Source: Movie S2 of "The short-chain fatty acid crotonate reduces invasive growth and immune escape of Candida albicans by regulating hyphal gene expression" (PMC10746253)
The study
The authors add crotonate, a tool for raising histone crotonylation, to the fungus C. albicans and examine its cell shape, gene expression and interaction with mouse macrophages.

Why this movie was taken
To follow fungal cells growing alone, without macrophages, in liquid medium with or without 10 mM crotonate. The strain is probably wild-type SC5314. The file caption says medium M199 (pH 5.4, glucose, used to induce hyphae); the main text instead cites Movie S2 for CAS (casamino acids, pH 5.9-6.0), so the medium is unsure. Transmitted-light imaging, no fluorescent marker apparent, 20x objective, 37°C, one image every 15 min for 5 h. The printed clock appears to be hours:minutes; the first usable frame reads 00:45 and the last 05:00. Scale bar 100 µm. The two conditions probably play one after the other, with the clock restarting; the two frames supplied carry no treatment label, so the order is unsure.

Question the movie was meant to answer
Does crotonate change the shape or growth of the cells over time in this medium?

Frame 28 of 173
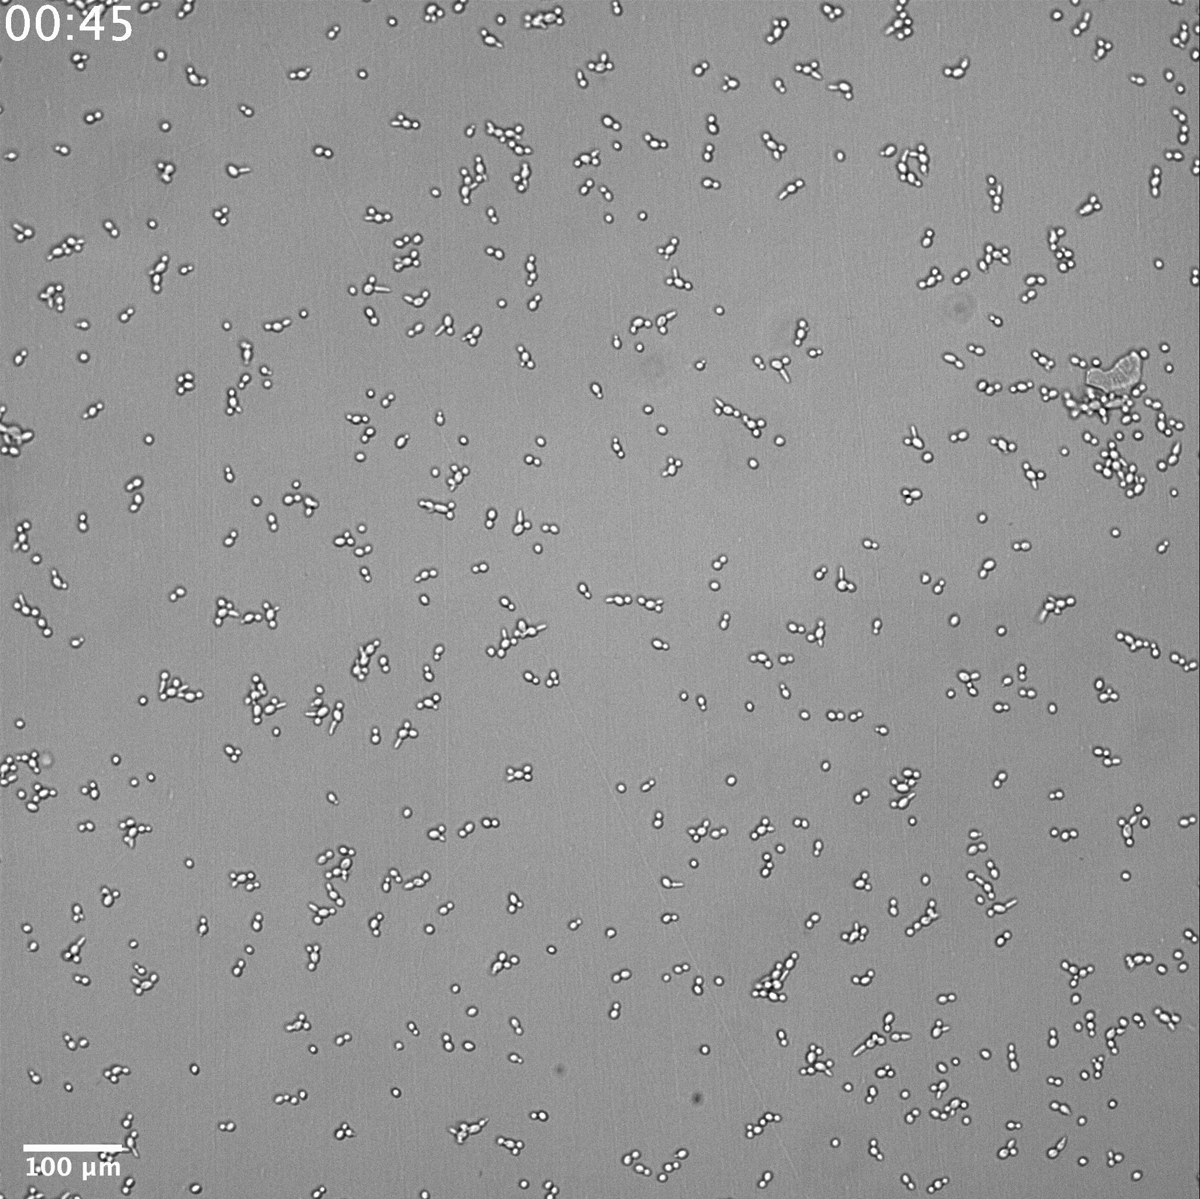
Candida albicans is a fungus that switches between round, budding yeast and filaments. In yeast growth, actin and secretory vesicles deliver wall material to a bud that soon rounds up. In hyphal growth, cues such as 37°C, fresh nutrients, serum or near-neutral pH, acting partly through cAMP-PKA signalling, relieve repression by Nrg1 and keep secretion focused at one tip, so a germ tube extends. Chromatin influences this switch. Crotonate can be converted to crotonyl-CoA, the donor for histone crotonylation, so the experiment asks whether supplying it changes growth or filamentation without macrophages. As a weak acid it could also act through pH or metabolism, which shape alone cannot separate.

This first sequence is the untreated control: its title card gives SC5314 in Medium 199, pH 5.4, 37°C. At 00:45 the population is mostly yeast, with many mother-bud pairs and small groups that probably include attached daughters. A minority have begun polarized growth: narrow projections, roughly 10-20 µm long, extend from rounder mother cells, some of which also carry round buds. These are probably germ tubes, though constrictions that would mark pseudohyphae are not resolved. In other work acidic medium retards initiation even when Nrg1 falls, by holding back BRG1 and UME6 [PMC6968649], so warmth and nutrients probably drive this early, uneven start, with cell-cycle stage adding variation.

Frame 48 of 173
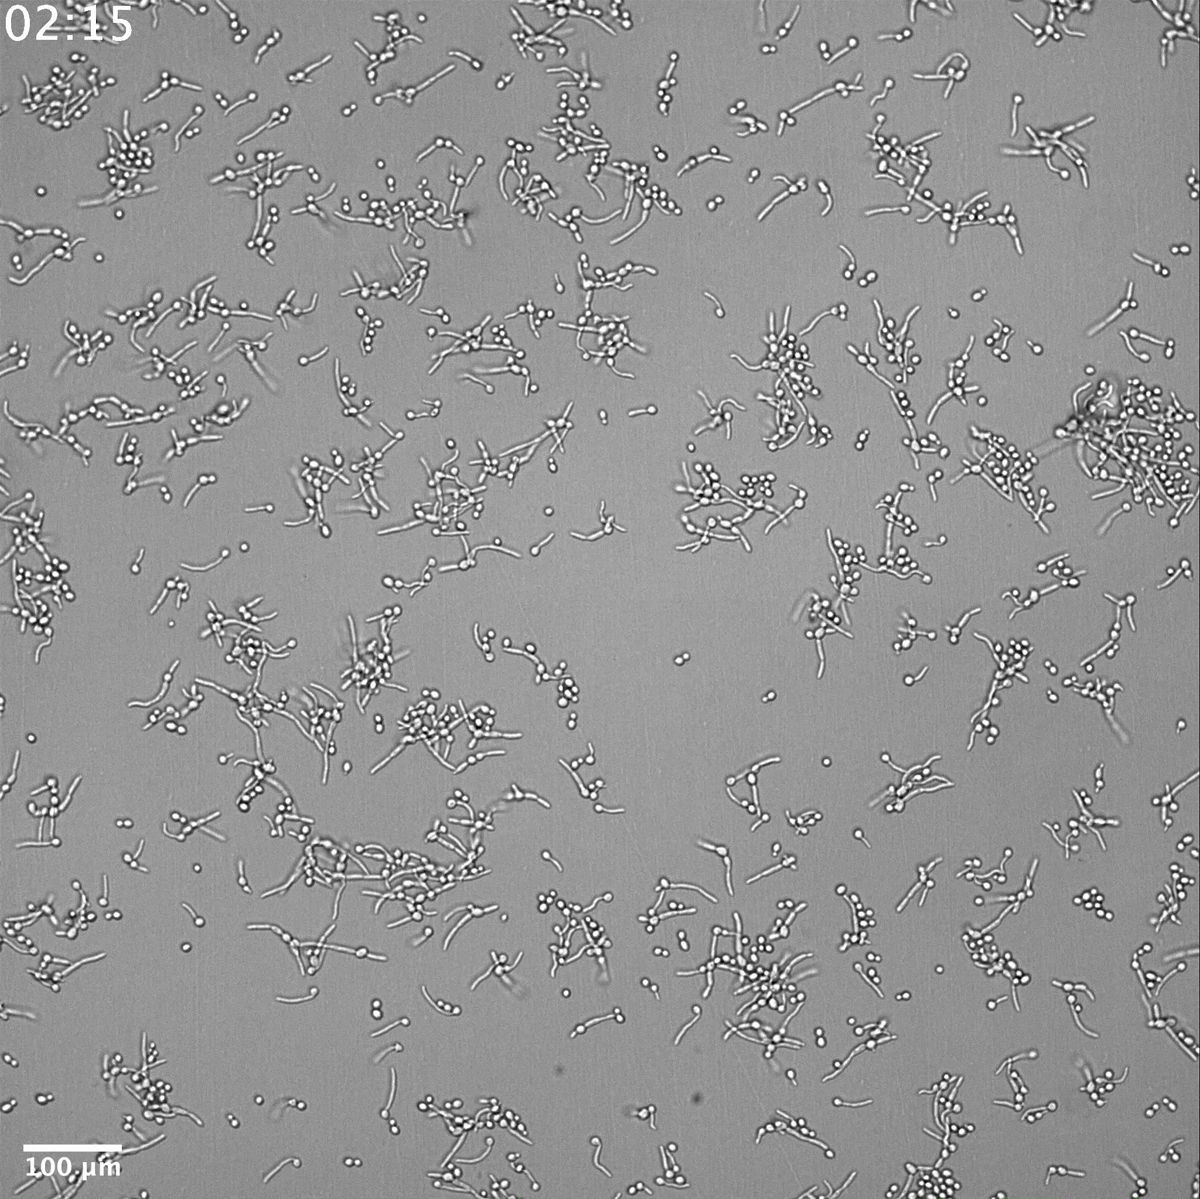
Most of the control population has now committed to filamentous growth, so the minority response at 00:45 was the leading edge of a culture-wide switch. Germ tubes become common from about 01:15-01:45, then lengthen steadily; by 02:15 many reach roughly 30-60 µm. One clear filament grows from about 30 to 60 µm between 01:30 and 02:15, near 0.7 µm/min, while others are slower. That is at or somewhat above the mean of 0.42 µm/min reported for hyphae at 37.5°C in another medium [PMC7643834]; a Spitzenkörper at the tip is known to concentrate vesicle delivery. Fairly even width and still-round mother cells favour true hyphae over pseudohyphae, though septa remain unresolved. Some round cells and pairs have not filamented.

The cells also stop drifting as they germinate. Between 00:45 and 01:00 almost none of the small regions compared keep their cell pattern in place; between 02:00 and 02:15 about four-fifths do. C. albicans is non-motile, so drift or settling probably first brought cells into clusters. Hyphal adhesins such as Als3 and Hwp1 may then fix them to the surface and each other, although the movie reports no adhesin and larger clusters could also simply settle. Some tips blur as they grow out of the focal plane, so lengths are minimums.

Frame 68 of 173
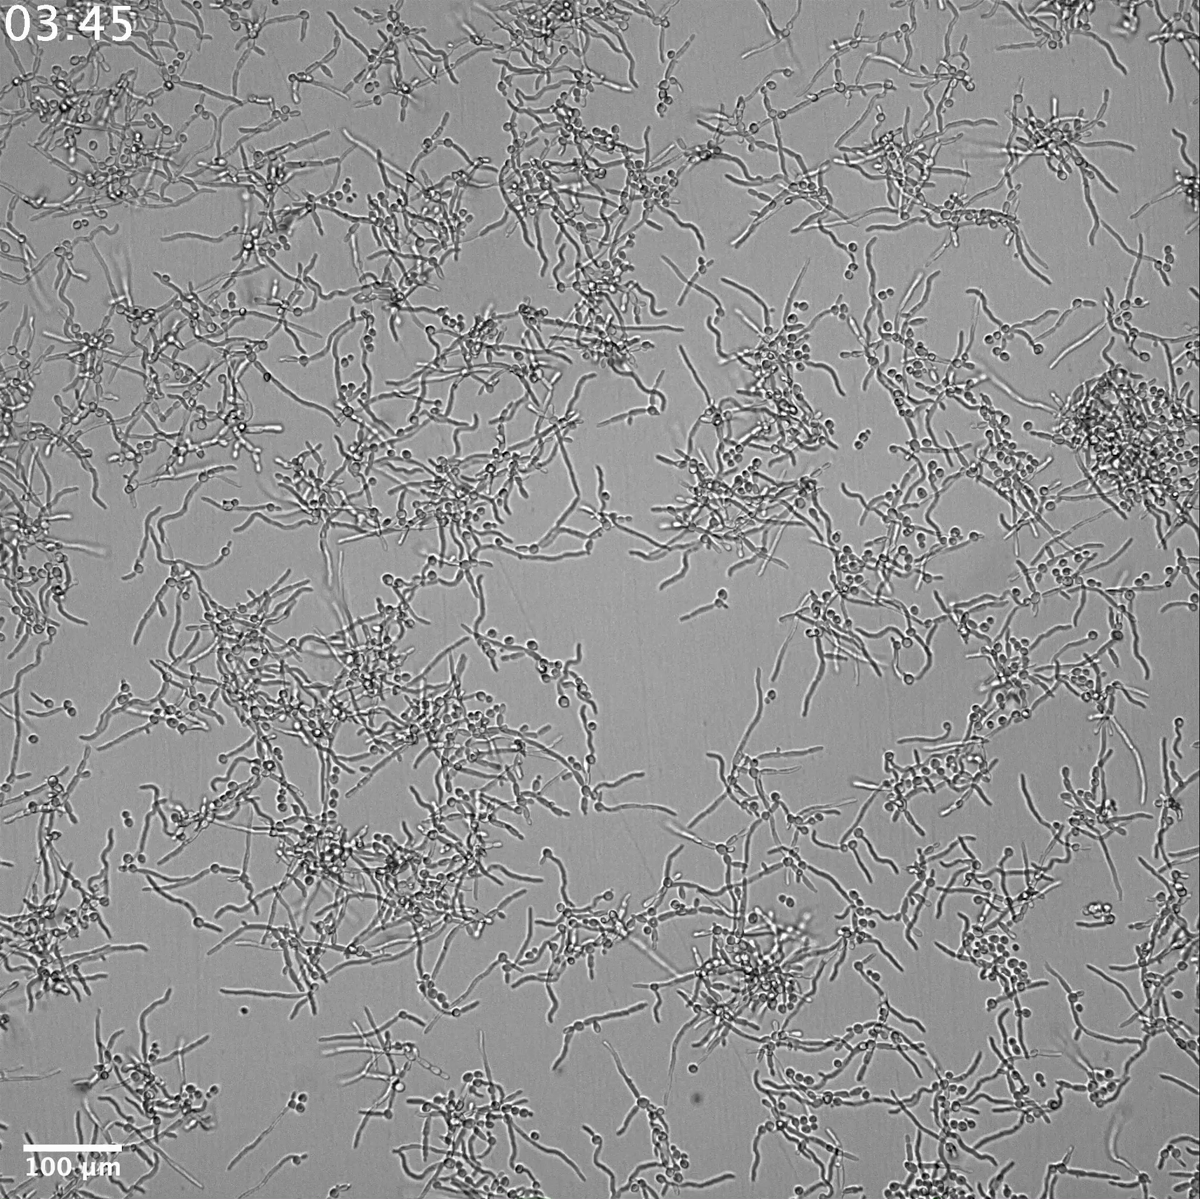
The hyphal programme has been sustained: the cells keep adding wall at their tips rather than returning to yeast growth. From 02:15 to 03:45 filaments extend steadily at roughly 0.5-0.8 µm/min, many reaching about 60-100 µm and the longest clear one about 120 µm. Such constancy fits growth confined to the apex. In C. albicans hyphae, compartments behind the tip often become vacuolated and pause in the cell cycle, while the apical one keeps extending.

The cells are now anchored: nearly all clusters and free filaments keep their positions from one time point to the next, so separate groups interlace through hyphal growth rather than drift. Crossing filaments probably entangle, perhaps aided by adhesins, an early biofilm-like arrangement. A few short side projections can be seen to arise from uncrowded mother cells and filaments, so branches or second germ tubes have begun; in the clusters overlaps hide their origins. Fewer loose round cells remain, having germinated or joined clumps; some pairs and clumped cells still stay round.

The filaments' darker appearance at 03:45 is an abrupt focus change, not evidence of cell damage.

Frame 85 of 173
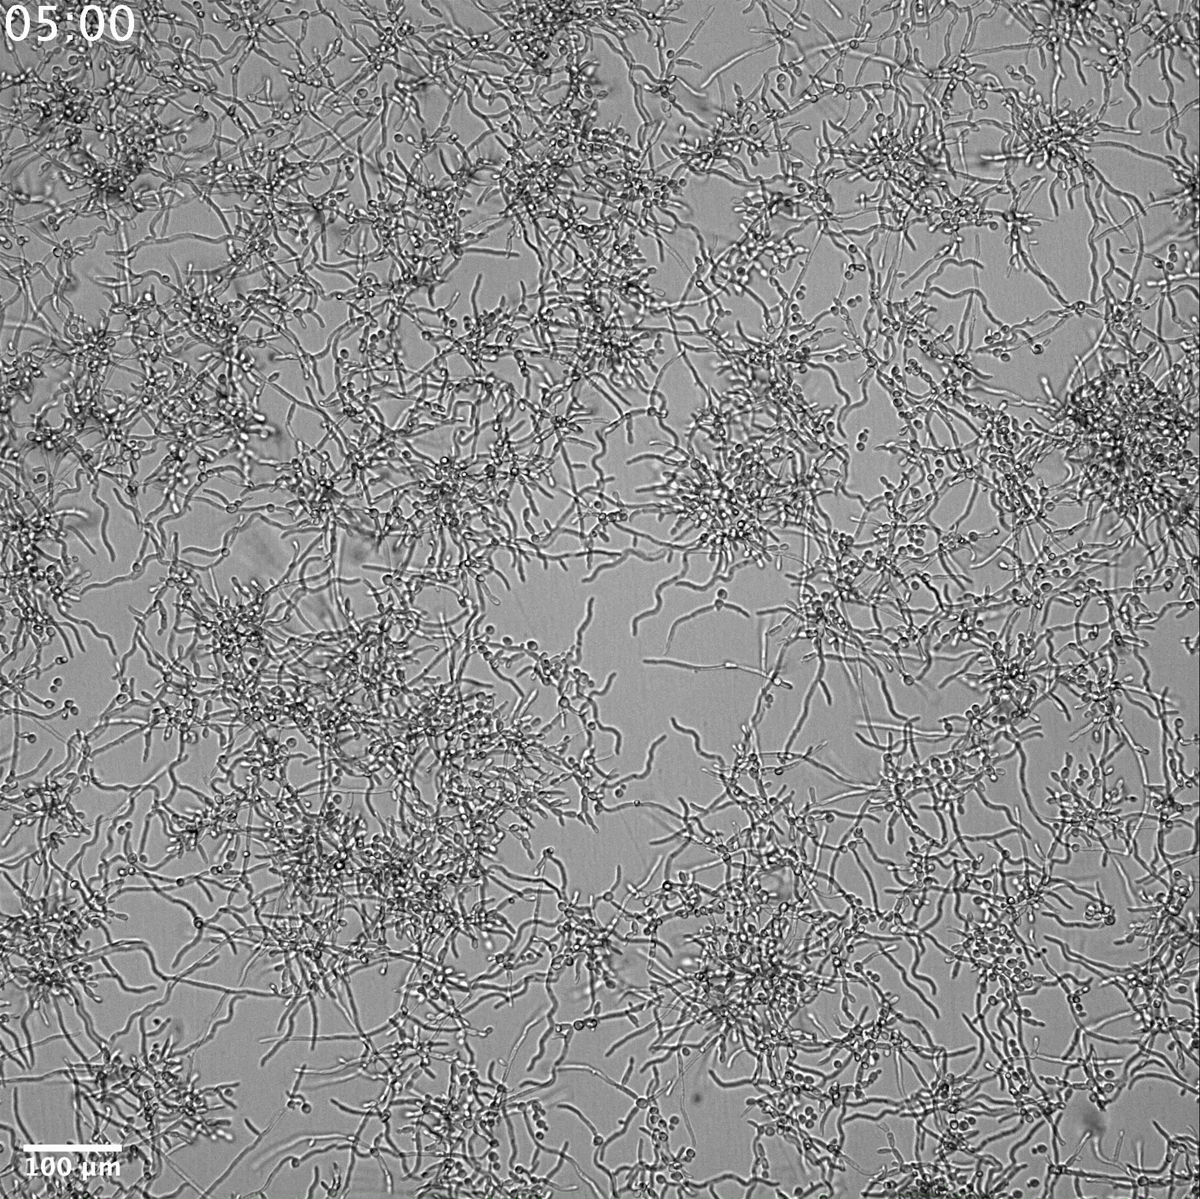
The fungus now expands both by tip extension and by starting many new outgrowths, turning separate clusters into a nearly continuous mesh by 05:00. An isolated small cell group shows both: its existing filament lengthens steadily from about 42 to 80 µm, near 0.5 µm/min, while a second filament, barely a stub at 03:45, extends to about 30 µm on the opposite side. Three other clear tips advance at roughly 0.6-0.75 µm/min.

Around the clusters, short stubby projections multiply. Some rise as even-width branches from filaments behind the tip, as expected when paused compartments re-enter the cell cycle. Others are oval or elongated segments joined at waists to mother cells, so a part of the control also makes lateral buds or pseudohyphal-like cells beside its true hyphae. Some bright ends are probably filaments rising out of focus, and crowded cores remain unreadable.

Tips show no slowing over this interval, so nutrients are probably not yet limiting. Nearly all cells stay anchored in place. A few round pairs remain ungerminated, perhaps dormant or dead. Medium 199 at pH 5.4 without crotonate thus supports filamentation for the full 5 h.

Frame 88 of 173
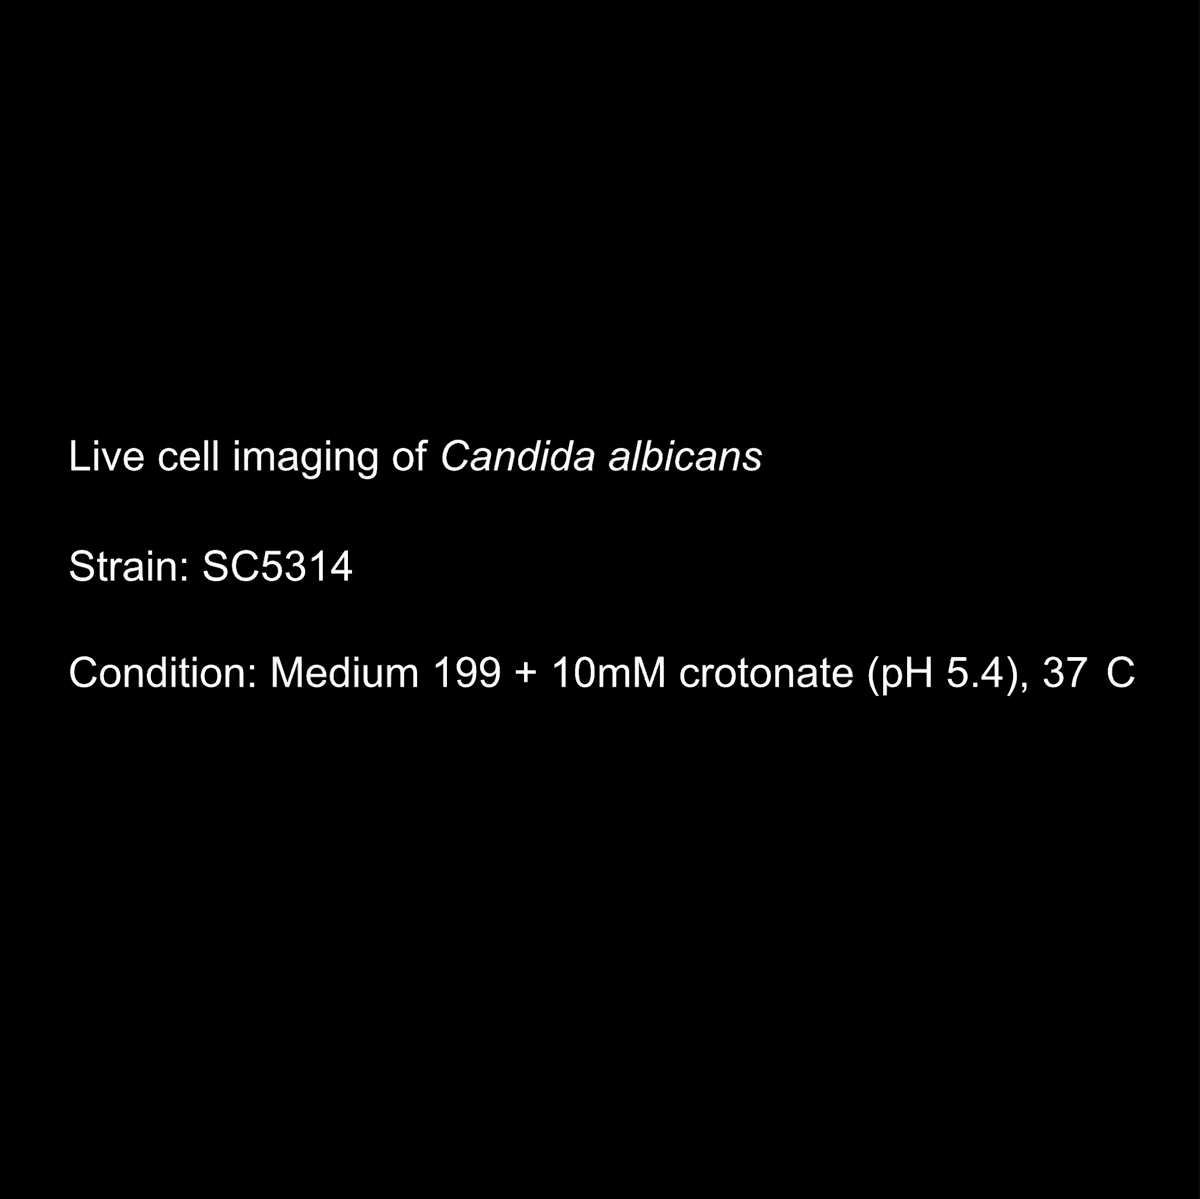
No cells are shown here: the title card introduces SC5314 in Medium 199 with 10 mM crotonate, pH 5.4, at 37°C. The preceding 5 h carried the matching card without crotonate, so strain, medium, pH and temperature are matched as labelled. In that control, warmth and M199 nutrients probably drove filamentation despite the mild acidity.

Acidity also matters for crotonate uptake. With a pKa near 4.7, roughly one-sixth of the acid, about 1.6 mM, should be uncharged at pH 5.4 and able to cross the membrane. In the more neutral cytosol it would release protons, which the Pma1 pump exports at ATP cost, while some crotonate could become crotonyl-CoA for histone crotonylation. In other work cytosolic alkalinization precedes germ-tube formation, and strains with truncated Pma1 have a lower cytosolic pH and filament less well [PMC6521590], so an acid load alone could matter.

The control sets the comparison: germ tubes common by 01:15-01:45, extension near 0.5-0.75 µm/min, cells anchored by about 02:15, and a mesh by 05:00. Delayed germination, slower tips or persistent budding would each indicate a different effect.

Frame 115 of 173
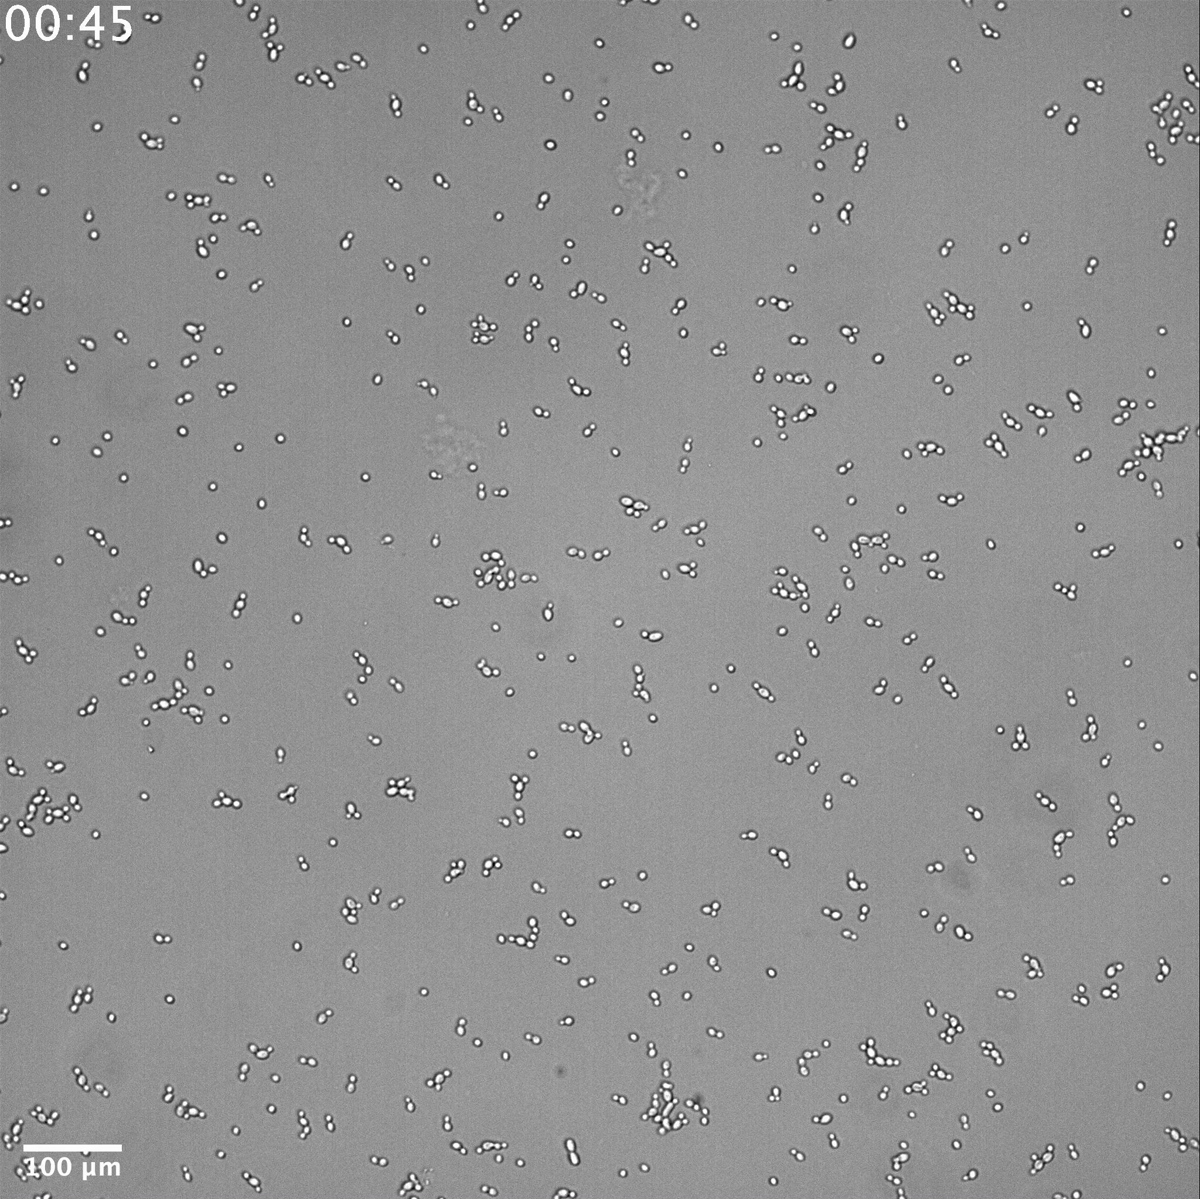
With crotonate, the cells at 00:45 remain in the yeast programme: almost all are round or oval, singly, in mother-bud pairs or in small groups, and I see no clear germ tube. At the same clock time the untreated control already had a minority with projections 10-20 µm long, so crotonate appears to delay or prevent the start of polarized growth. Many mothers carry one or more small round buds, which suggests that polarity can still be established but secretion is not held at one persistent tip. Some buds may predate the medium, so one time point does not prove active division.

Nrg1 repression may persist, through altered histone crotonylation or a block upstream of it. Alternatively Nrg1 may fall normally while the activators BRG1 and UME6 stay low, as acidic medium does in other work [PMC6968649]. Weak-acid entry could also lower cytosolic pH within minutes and dampen cAMP-PKA signalling, so the early timing does not single out chromatin. Later germination would indicate delay, continued budding a switch in growth form, and unchanged cells a general arrest.

